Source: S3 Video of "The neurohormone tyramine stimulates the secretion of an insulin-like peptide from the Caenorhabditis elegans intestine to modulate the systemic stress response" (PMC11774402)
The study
The authors use Caenorhabditis elegans to ask how tyramine, a neurohormone released during the worm's flight response, acts on the intestine and on resistance to environmental stress.

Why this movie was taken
It belongs to a set of intestinal calcium recordings in worms on or off tyramine, with or without food. Here a wild-type young adult moves freely on agar containing 30 mM tyramine, without food, after about 5 min of acclimation. The calcium sensor GCaMP6 is expressed in the intestine (Pges-1 promoter; green, brighter when calcium rises). Single panel: grey is presumably the transmitted-light image of the worm, with the GCaMP signal overlaid. 5x objective, widefield. Recordings were acquired at 15 frames per second and analysed over 5 min; the playback speed of this file is not stated and many frames are repeats. No clock, scale bar or head/tail label is visible in the frames supplied.

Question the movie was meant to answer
What does intestinal calcium do, in space and time, in a worm exposed to tyramine without food?

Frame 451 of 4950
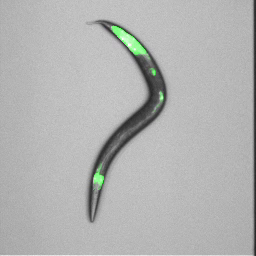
The intestine of *C. elegans* is a tube of only 20 epithelial cells, arranged in nine rings from the pharynx to the rectum and coupled by gap junctions. In fed worms, other work shows that IP3 receptors release stored calcium about every 45-50 s, usually starting in the posterior cells and spreading forward as a wave that drives defecation (PMC2409367); the timing of this rhythm depends on food (PMC4657007). Tyramine, released by neurons during flight, can reach the gut, where the G-protein-coupled receptor TYRA-3 has been implicated in its action. The experiment asks whether tyramine from the agar engages this calcium machinery when feeding is not driving it.

The tail is the end drawn into a fine whip, and the head is the blunt end, where the pale pharynx lies. GCaMP is already very bright in the posterior intestinal cells, with a sharp anterior edge that may follow a cell boundary. The first cells behind the pharynx are also bright, while the mid-intestine shows only small patches. The authors' fed worm without tyramine is also bright at these two ends between waves, so this pattern is probably partly sensor expression or ordinary resting calcium and not a sign of tyramine. One frame cannot distinguish a wave beginning in the posterior cells from a steady elevation there.

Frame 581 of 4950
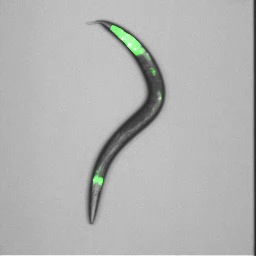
Calcium spreads a short way forward from the posterior intestine, then recedes without recruiting the mid-gut. The GCaMP signal first extends along one side of the tube, perhaps in one cell of the next ring, and then that extension fades back to near the original boundary. The posterior cells behind it stay bright throughout, only slightly less intense at the end. This looks more like a sustained elevation with a small, failed advance than a full defecation-type wave.

Probably too little calcium or IP3 passed forward to trigger self-sustaining release in the next cells, and SERCA pumps then refilled their stores. Meanwhile the signal in the first cells behind the pharynx shrinks and the mid-gut patches weaken, so calcium there is probably falling as well. A display threshold could exaggerate these edges.

The worm barely changes posture, so movement is unlikely to explain the changes. In other work, exogenous tyramine immobilises worms, which would fit this stillness.

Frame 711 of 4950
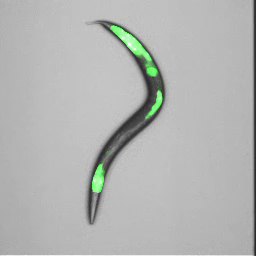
A calcium wave now travels forward along the gut. GCaMP first brightens in cells just ahead of the posterior block and joins it to the nearby patch, then rises along one side of the mid-gut, and finally expands in the first cells behind the pharynx. The front crosses from the posterior block to the anterior cells in about 80 frames. The mid-gut is therefore excitable, and the earlier failed advance did not mean that conduction was blocked.

Probably IP3 receptors release stored calcium in each ring in turn, with IP3 or calcium passing through gap junctions to start the next. Whether tyramine lowers the threshold for this cannot be told without an off-tyramine worm.

Recovery also starts toward the rear: the signal behind the isolated patch fades first, while the mid-gut strip has only begun to narrow and the anterior cells stay bright, consistent with calcium pumps clearing the earliest-activated cells first. The long dark stretch ahead of the strip may be gut hidden by the gonad or below the display threshold.

The tail flexes very slightly as the wave reaches the anterior cells. In fed worms calcium in the posterior gut makes the posterior body wall contract (PMC9374441), so this may be a faint remnant of that step, but no clear body shortening accompanies the wave.

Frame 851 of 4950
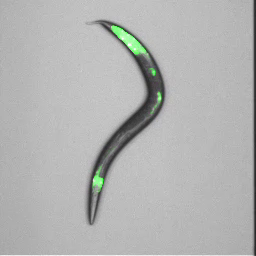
The wave is ending: calcium falls along the mid-gut and then in the first cells behind the pharynx, while the hindmost cells are already rising again. GCaMP in the bridge ahead of the posterior block and in the isolated patch drops quickly at first, then more slowly, as expected if SERCA and plasma-membrane pumps clear calcium once IP3 receptors close. The mid-gut strip thins to a thread, and the anterior signal shrinks, most clearly beside the pharynx.

The posterior cells behave differently. Their tail-most tip dims briefly, then refills, and the block later brightens out to its front edge while everything ahead keeps fading. This refines the earlier "sustained elevation": these cells probably oscillate on a high baseline, with the display hiding much of the swing. The renewed rise starts at the rear, where pacemaking normally begins in fed worms, and may prime another wave, but it has not yet crossed into the next cells. The body remains still.

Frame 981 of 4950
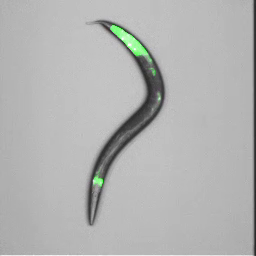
The posterior cells' renewed rise produces another short, failed calcium advance. GCaMP spreads forward quickly along the same side of the tube as in the first failure, probably in the same cell of the next ring. It then fades more slowly without reaching the isolated patch. As the advance recedes, the front of the posterior block dims. The tail-most cells then dim briefly too, before the whole block brightens again to its front edge, supporting repeated oscillation on a high baseline.

Conduction beyond this ring therefore appears intermittent: the rear is active repeatedly, but only some rises travel far. Just after a full wave, the cells ahead may still have inactivated IP3 receptors or partly empty stores. The first failure is compatible with this, because the mid-gut and anterior cells were then fading as they are now, as they would after an earlier, unseen wave. A weak trigger remains possible.

The mid-gut thread and the first cells behind the pharynx keep losing signal, consistent with continued calcium clearance. The worm stays still, so these changes are unlikely to be movement artefacts.

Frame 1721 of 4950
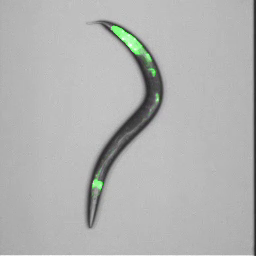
The intestine alternates full calcium waves with short, stalled advances, and two such cycles have passed since the previous frame. In each, GCaMP rises from the posterior block along the next ring, joins the isolated patch and fills the mid-gut strip. The cells behind the pharynx peak last, near frames 1090 and 1495, so the waves are about 400 frames apart. Clearance is slower than the rise.

Once during each decay, near frames 1288 and 1693, the rear makes a short advance along the same side of the next ring, which stalls while the mid-gut is still recovering. The second of these is now receding. This pattern suggests refractoriness: IP3 receptors or stores ahead probably need longer to recover than the posterior pacemaker takes to fire again.

The tail flexes slightly as each full wave reaches the anterior cells, but not during the stalled advances. Any link to body-wall muscle may therefore need a full wave, though the movement is far too small to call a normal defecation contraction.

The sustained rhythm without food is striking, but attributing it to tyramine requires the off-tyramine control.

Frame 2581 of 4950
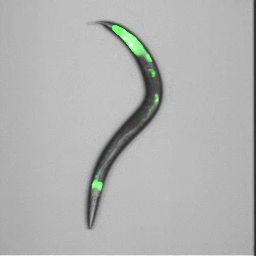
The gut fires two more full waves, and between them a stalled advance for the first time gets as far as the isolated patch. After the first wave, one short advance stalls in the next ring near frame 2098. The next, near frame 2224, fills that ring, then lights the patch, and stops there. The ring dims to about half while the patch holds its calcium, so the patch briefly looks isolated and active. A further posterior rise then refills the ring, and only now do the mid-gut strip and the cells behind the pharynx fire.

Order is therefore still ring before patch; the patch simply clears more slowly. Excitability ahead probably returns step by step, so successive posterior pulses reach farther until one passes. The interval between waves lengthens to about 490 frames in this cycle, which contains two stalled advances and not one.

The posterior cells then dip most deeply, including the tail tip, while the anterior cells are still bright. They refill and make another stalled advance as the mid-gut fades. The anterior and mid-gut peaks show no clear run-down.

The tail flexes with each full wave, now visibly, as the anterior cells are recruited, then relaxes slowly. Probably a weak posterior muscle contraction persists under tyramine.

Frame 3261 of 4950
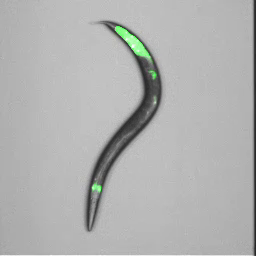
The intestine completes one more full posterior-to-anterior calcium wave, framed by stalled advances on both sides. The earlier advance recedes, and a stronger one near frame 2701 reaches the patch, which brightens only partly, before the ring dims again. The next posterior rise fuses block, ring and patch while the mid-gut is still near its minimum, and only afterwards fills the mid-gut strip and the first cells behind the pharynx. By the time those cells peak, the ring has begun to dim, and the tail-most cells dip soon after.

During the decay the rear advances twice more: weakly near frame 3079, then farther near 3196, after which the patch regains some signal. Reach thus grows from one pulse to the next, as expected if IP3 receptors or stores ahead are recovering. The ring has emptied again and the front of the block is rising once more.

As the wave arrives behind the pharynx the tail bends clearly, stays bent for about 50 frames and then snaps back. It does not move with the stalled advances. In fed worms the posterior body wall contracts with the calcium wave (PMC9374441), so this is probably a reduced form of that coupling, though no whole-body shortening is evident. The rhythm persists, suggesting that stores are being replenished.

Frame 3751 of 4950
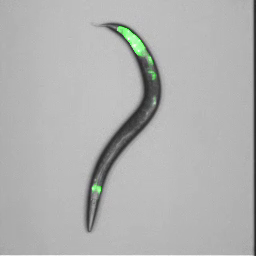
The intestine fires another full calcium wave, and the rear then restarts twice before the gut ahead has recovered. GCaMP joins the ring, patch and mid-gut strip while the first cells behind the pharynx have barely begun to rise. Those cells peak later, with the ring about to dim, so recruitment still runs posterior to anterior. The decay is slower and fades last as a mid-gut thread.

During this decay the posterior cells send calcium weakly into one side of the next ring near frame 3601, and more strongly near 3709. Both retreat without regenerating the wave, favouring refractory cells ahead, probably with IP3 receptors or stores still recovering. The second is receding now: the ring and the front of the block are dimming, while the patch, reached last, is still slightly raised and the mid-gut stays at its low. The similar reach of successive waves argues against store exhaustion.

The tail makes its largest movement so far just as the wave reaches the anterior cells, bending within about 30 frames and then relaxing over several hundred. The rest of the body hardly moves. This is probably posterior muscle responding to the wave while tyramine keeps most body muscle quiet; exogenous tyramine immobilises worms partly through SER-2 (PMC3614513).

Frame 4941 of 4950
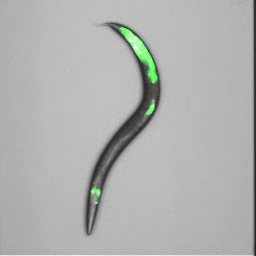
The gut completes two more full calcium waves, near frames 3925 and 4465, then appears to be starting the next as the movie ends. In each, ring and patch have joined the posterior block before GCaMP rises in the mid-gut strip, and the first cells behind the pharynx follow about 20 frames later. The ring clears first and the tail-most cells then dip deeply, while the anterior cells decay more slowly.

During each decay the posterior cells brighten and dim repeatedly. After the first wave, one rise barely enters the next ring and the second fills one side of it and faintly reaches the patch. After the other, one rise reaches only the block's front edge, the next goes farther along one side, and the latest fuses ring and patch. This growing reach suggests that IP3 receptors or stores ahead regain excitability step by step, until a posterior pulse can pass.

Two stalled advances preceded each recent wave, so this third one is probably the next wave's first step. Whether it reaches the anterior cells remains unseen; only a tiny spot has appeared beside the pharynx. Part of the mid-gut strip has also been brightening slowly ahead of it. Ring and patch peaks are somewhat lower than early on, but the anterior peak is not, so the waves have not run down. The tail flexes only faintly with these two waves. Tyramine's contribution still needs the off-tyramine comparison.

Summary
The worm's intestine acts as an excitable tube: posterior cells repeatedly raise calcium, and some rises recruit cells toward the head. Probably IP3 receptors release stored calcium, gap junctions pass the signal forward, and pumps restore the resting state. The authors' *itr-1* mutant on tyramine, which shows only two large events in a recording of the same length, supports the IP3-receptor step.

The first advance stalls near frame 500. Nine full waves follow, reaching the mid-gut near frames 640, 1035, 1440, 1845, 2330, 2825, 3330, 3880 and 4430. In every one the order is block front, next ring, patch, mid-gut, then the cells behind the pharynx, which decay slowly. Early intervals are about 400 frames, later ones 485-550. One stalled advance separates the early waves and two separate the later ones; another advance fuses with the patch at frame 4941. The waves become less frequent but keep their reach, so stores do not appear exhausted. The opening title gives 10x playback. If the 4500 frames are the 5 min recorded at 15 per second, the intervals are about 26-37 s.

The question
With tyramine and no food, intestinal calcium oscillates repeatedly rather than staying uniformly high or silent. It is strongest in the posterior cells, which pulse on a bright baseline. Some pulses stall in the next ring or patch (near frame 500, and the residual advance at 1721), while others travel through the mid-gut to the cells behind the pharynx (frame 711). Frame 3261 shows the low before a new wave and frame 4941 a new advance.

The movie answers the descriptive question clearly for this animal. Its waves come about 1.5 to 2.4 times as often as in the authors' fed worm without tyramine, whose waves are 790-955 frames apart with no stalled advances of this kind evident. That worm crawls, has food and has equally bright gut ends at rest, so neither the baseline nor the rhythm can be credited to tyramine without an unfed, off-tyramine worm. The *tyra-3* mutant on tyramine has waves about as often (500-560 frames) in the single example, so this movie cannot show the role of TYRA-3 either. The seconds are uncertain: the same clock gives 53-64 s for the fed worm, which is described as cycling every 45-50 s.

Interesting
1. *Full waves may be gated by step-by-step recovery from a faster posterior rhythm.* Advances that lead up to each wave are about 110-135 frames apart (7-9 s on the clock above). In all five later cycles the second advance is stronger and goes farther than the first, and the next one passes. The wave interval lengthens by about 80 frames just when the second stalled advance appears. Confidence is moderate, because the quiet gap after each wave varies. Per-cell traces, with weakened IP3 receptors or SERCA, would test it.

2. *Stalled advances all favour the same side, and the patch outlasts the ring behind it.* About 65-95% of the ring signal lies on one side in stalled advances, and about 70-75% in full waves. One cell of a pair may be better coupled, or expression and focus may favour that side. The ring always lights before the patch, but clears sooner, so the patch can look active alone (near frame 2260). Confidence in the bias is high, in its cause low. Ratiometric single-cell imaging and innexin mutants would test it.

3. *The tail flexes with every full wave but with none of the stalled advances.* The bend comes around the time the cells behind the pharynx are recruited, is barely detectable in most waves and is clear in the fourth to seventh, largest near frame 3350, while the head stays still. In fed worms calcium in the posterior gut makes the posterior body wall contract (PMC9374441), so this may be a reduced form of that contraction in a worm that tyramine otherwise keeps immobile. Confidence is high in the movement, low in its identity. Imaging gut and muscle together, with tyramine-receptor and *pbo-4* mutants, would test it.

